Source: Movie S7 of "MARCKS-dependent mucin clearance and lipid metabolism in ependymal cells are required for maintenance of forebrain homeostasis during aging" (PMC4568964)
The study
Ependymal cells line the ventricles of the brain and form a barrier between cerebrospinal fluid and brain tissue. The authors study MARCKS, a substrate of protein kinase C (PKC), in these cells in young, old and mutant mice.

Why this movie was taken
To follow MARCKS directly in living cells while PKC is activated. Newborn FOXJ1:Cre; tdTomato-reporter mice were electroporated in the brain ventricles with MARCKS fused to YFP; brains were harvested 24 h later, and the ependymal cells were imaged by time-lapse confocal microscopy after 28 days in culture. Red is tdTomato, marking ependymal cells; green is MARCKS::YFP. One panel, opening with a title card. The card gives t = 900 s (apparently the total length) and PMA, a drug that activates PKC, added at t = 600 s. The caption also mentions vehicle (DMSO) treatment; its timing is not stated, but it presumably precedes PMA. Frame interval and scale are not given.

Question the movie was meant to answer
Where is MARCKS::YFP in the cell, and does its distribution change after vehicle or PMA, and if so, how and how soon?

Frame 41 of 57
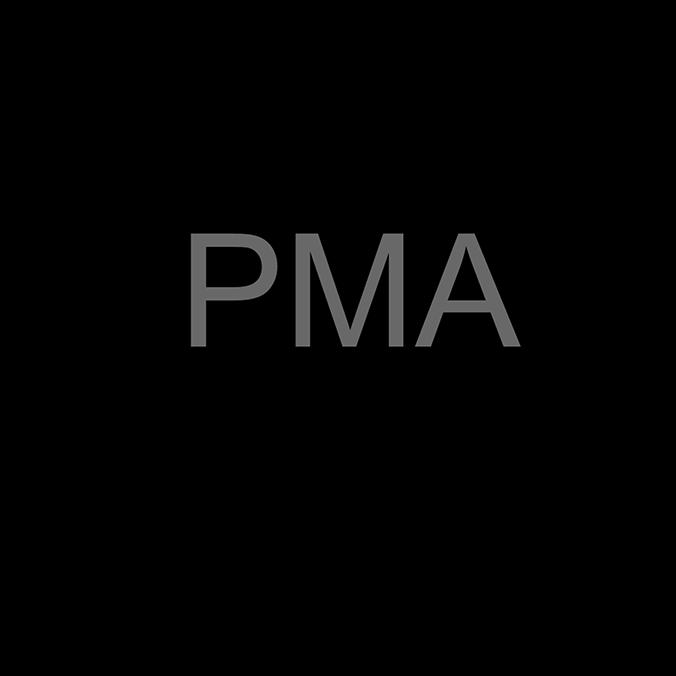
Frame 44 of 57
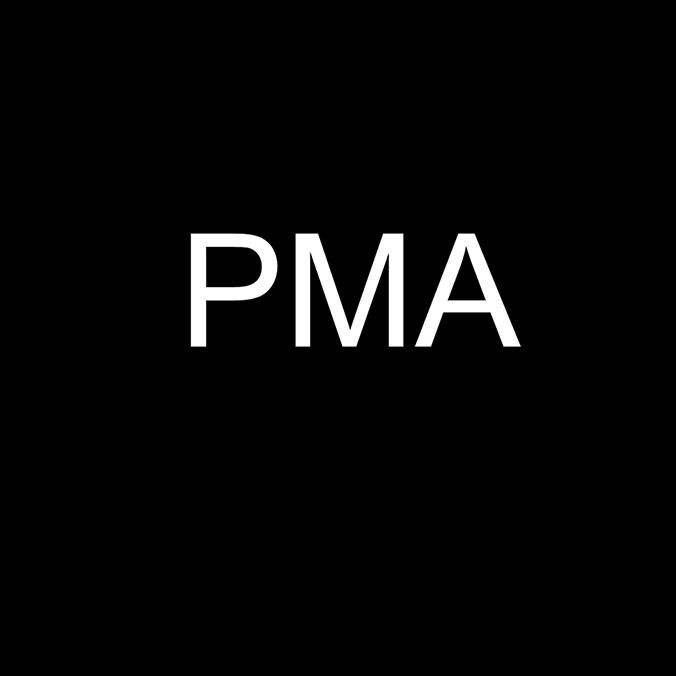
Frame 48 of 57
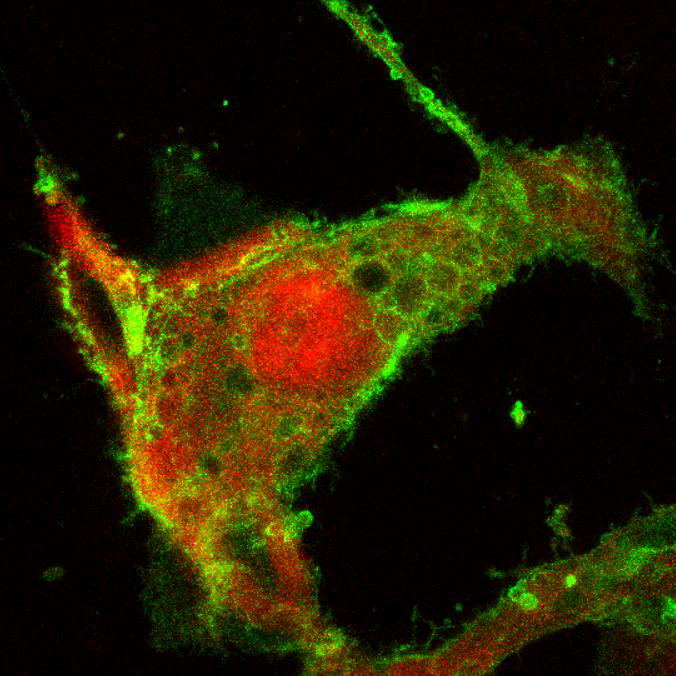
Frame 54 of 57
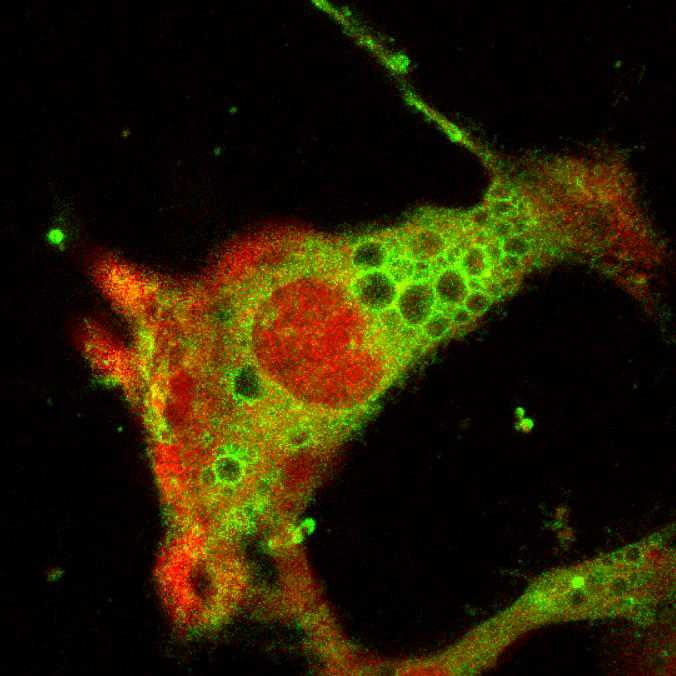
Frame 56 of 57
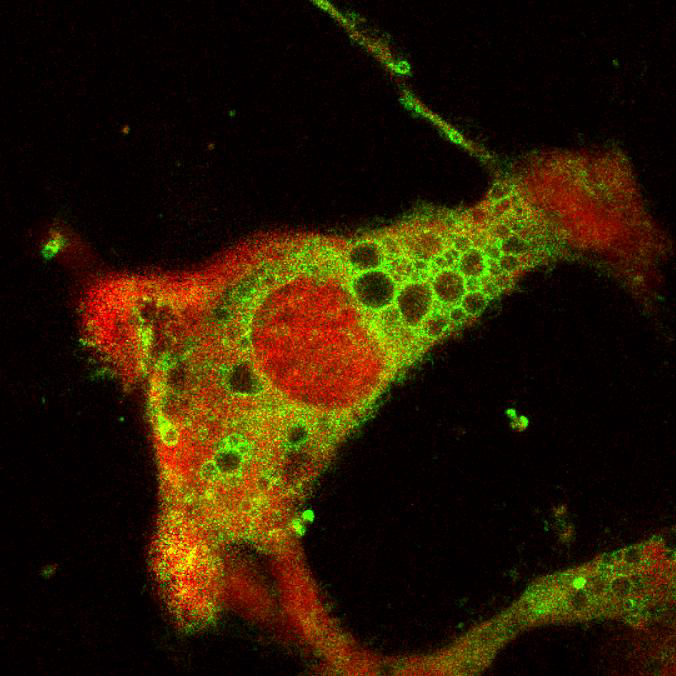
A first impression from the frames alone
Vacuole rims gain MARCKS after PMA instead of losing it. Seen: at frame 48 the rims are faint while the free edge is bright. By frame 51 the edge peak is gone and the rims are sharper. At 52-54 they are the brightest MARCKS structures, and they are still bright at 56. The notes put them at nearly twice their level before release, still rising after the cytoplasm had filled. Simple phosphorylation-driven release predicts that MARCKS should leave all acidic membranes. Inference: freed MARCKS is captured by vacuole membranes, either because PKC is less active or phosphatase more active there, or because the myristate finds another partner. A focus shift between 48 and 51 could account for part of the gain.

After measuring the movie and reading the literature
Freed MARCKS gathers on vacuole membranes after PMA
In the one cell that could be measured, the membranes around internal vacuoles became brighter with the protein MARCKS after a drug that switches on protein kinase C drove it off the cell edge, a result the authors themselves state and illustrate.

What is missing comes first. No membrane marker, z-stack or second measured cell backs this finding, and isolated vacuoles were not measured before PMA. All calls are spent.

MARCKS sits on the inner face of the plasma membrane and is released when protein kinase C phosphorylates it. In this one cultured ependymal cell, PMA is followed by a fading edge, a filling cytoplasm, and vacuole membranes that become the brightest MARCKS structures.

The observation holds in 1 of 1 cell. Rim green was 116 +/- 12 over 18 pre-PMA images and still 117 in the first post-PMA image, then 148, 194, 197 and 163: 4 of 5 images above the whole earlier range. The peak gain is about 1.7-fold. The edge fell from 151 to 72-106. The brightest pixels moved into the vacuole cluster, from 15% to 81%. Only five images are independent.

Several measurements weaken the claim. In the cluster, the rim-to-surroundings ratio is not clearly raised (1.11 before; 1.03, 1.14, 1.16, 1.07 after), and the rim excess leaves the earlier range in only 2 of 4 images. Focus improved between frames 50 and 52, and earlier rims were brighter in better focus. On the other side, pre-PMA vacuoles had the best contrast yet dimmer rims, although the vacuoles were not matched one to one. Isolated vacuoles at 52-56 show green rims in 7 of 7 measurements and a soluble tdTomato rim in none. I read this as membrane binding on top of a large cytosolic rise, probability 0.7, size unknown.

The proposed capture mechanism is untested. Nothing shows where rim MARCKS came from, whether it is phosphorylated, whether PKC or phosphatase differs locally, or whether the vacuoles are acidic. Uptake of surface membrane remains a minor rival.

It is not new. The source paper, PMC4568964, reports 'elevation in localization to the membrane of intracellular vacuole-like structures'; the movie caption agrees, and Fig. S2C shows what looks like this cell with arrowheads on the rims. PKC-controlled cycling between plasma membrane and lysosomes is the title of a 1995 fibroblast paper I could not open. MARCKS on airway mucin-granule membranes is also published.

None of the 2 other movies opened resolves vacuoles. A second cell in the main movie shows faint rims by eye only. What is left as new is a measurement and a focus check.

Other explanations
1. Focus shift. For: red vacuole contrast is poor at 48 and 50 (lumen/outside 0.71, 0.73) and better at 52-56 (0.50-0.54), and pre-PMA rims are brighter when focus is better (r = -0.51). Against: pre-PMA vacuoles had the best contrast (0.33-0.39) yet dimmer rims, 98-137 against 163-197; the vacuole sets are not identical, which weakens this. Whole explanation 0.1; contributor 0.7.
2. Cytosol between packed vacuoles looks like rims. For: outside green rises too and the cluster rim/outside ratio hardly changes. Against: isolated rings at 52-56 with none in red; no pre-PMA isolated vacuoles measured. Whole explanation 0.2; contributor 0.6.
3. Uptake of MARCKS-bearing surface membrane. For: the caption says 'intracellular transport'; PMA-linked macropinocytosis in other cells (titles and abstracts only). Against: similar large vacuoles exist before PMA and the change is fast. Untested; some contribution 0.15.
4. Gain change or bleaching. Against: edge falls and rims rise within the same images. 0.03.
5. Locally low PKC or high phosphatase, as the first reader proposed: untested. Phosphorylated MARCKS keeps its myristate (established knowledge), so it is not required. 0.2.
Rivals 3 and 5 can coexist with the main explanation.

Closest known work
Nearest opened: PMC4568964 (source; passages and figures): same finding, same experiment. Left as new: only the numbers and the focus check, no new biology.
PMC398188, Allen and Aderem 1995, PKC-regulated MARCKS cycling between plasma membrane and lysosomes in fibroblasts: not opened, not in the collection. Known only from a citing sentence and reference title in PMC5461351. Same: PKC-controlled movement to an internal membrane. Differs: fibroblasts; timing unchecked.
PMC5461351 (opened in passages): secondary source for that; infection study.
PMC3184067 (opened): MARCKS associated with isolated airway mucin-granule membranes by blot. Differs: biochemistry, airway cells.
PMC10638260 (opened in passages): MARCKS colocalises more with EEA1 endosomes 30 min after LPS. Differs: macrophages, LPS, slower.
PMC6336777 (opened in passages): opposite direction, phosphorylated MARCKS leaves mitochondria and ER.

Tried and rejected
First script failed on a missing module, rerun as a check. A first rim search often hit its outer radius limit and was replaced; both show the gain. The crowded rim/outside ratio was inconclusive, so isolated vacuoles were measured after PMA, without a pre-PMA match. Gain and bleaching rejected; focus and crowding rejected as whole explanations but kept as contributors. Supplement PDF 1 has no readable text, so two of its pages were viewed as images. Searches found no other live-cell report of MARCKS on vacuole rims. All 40 calls are used, so nothing further could be run for this revision.

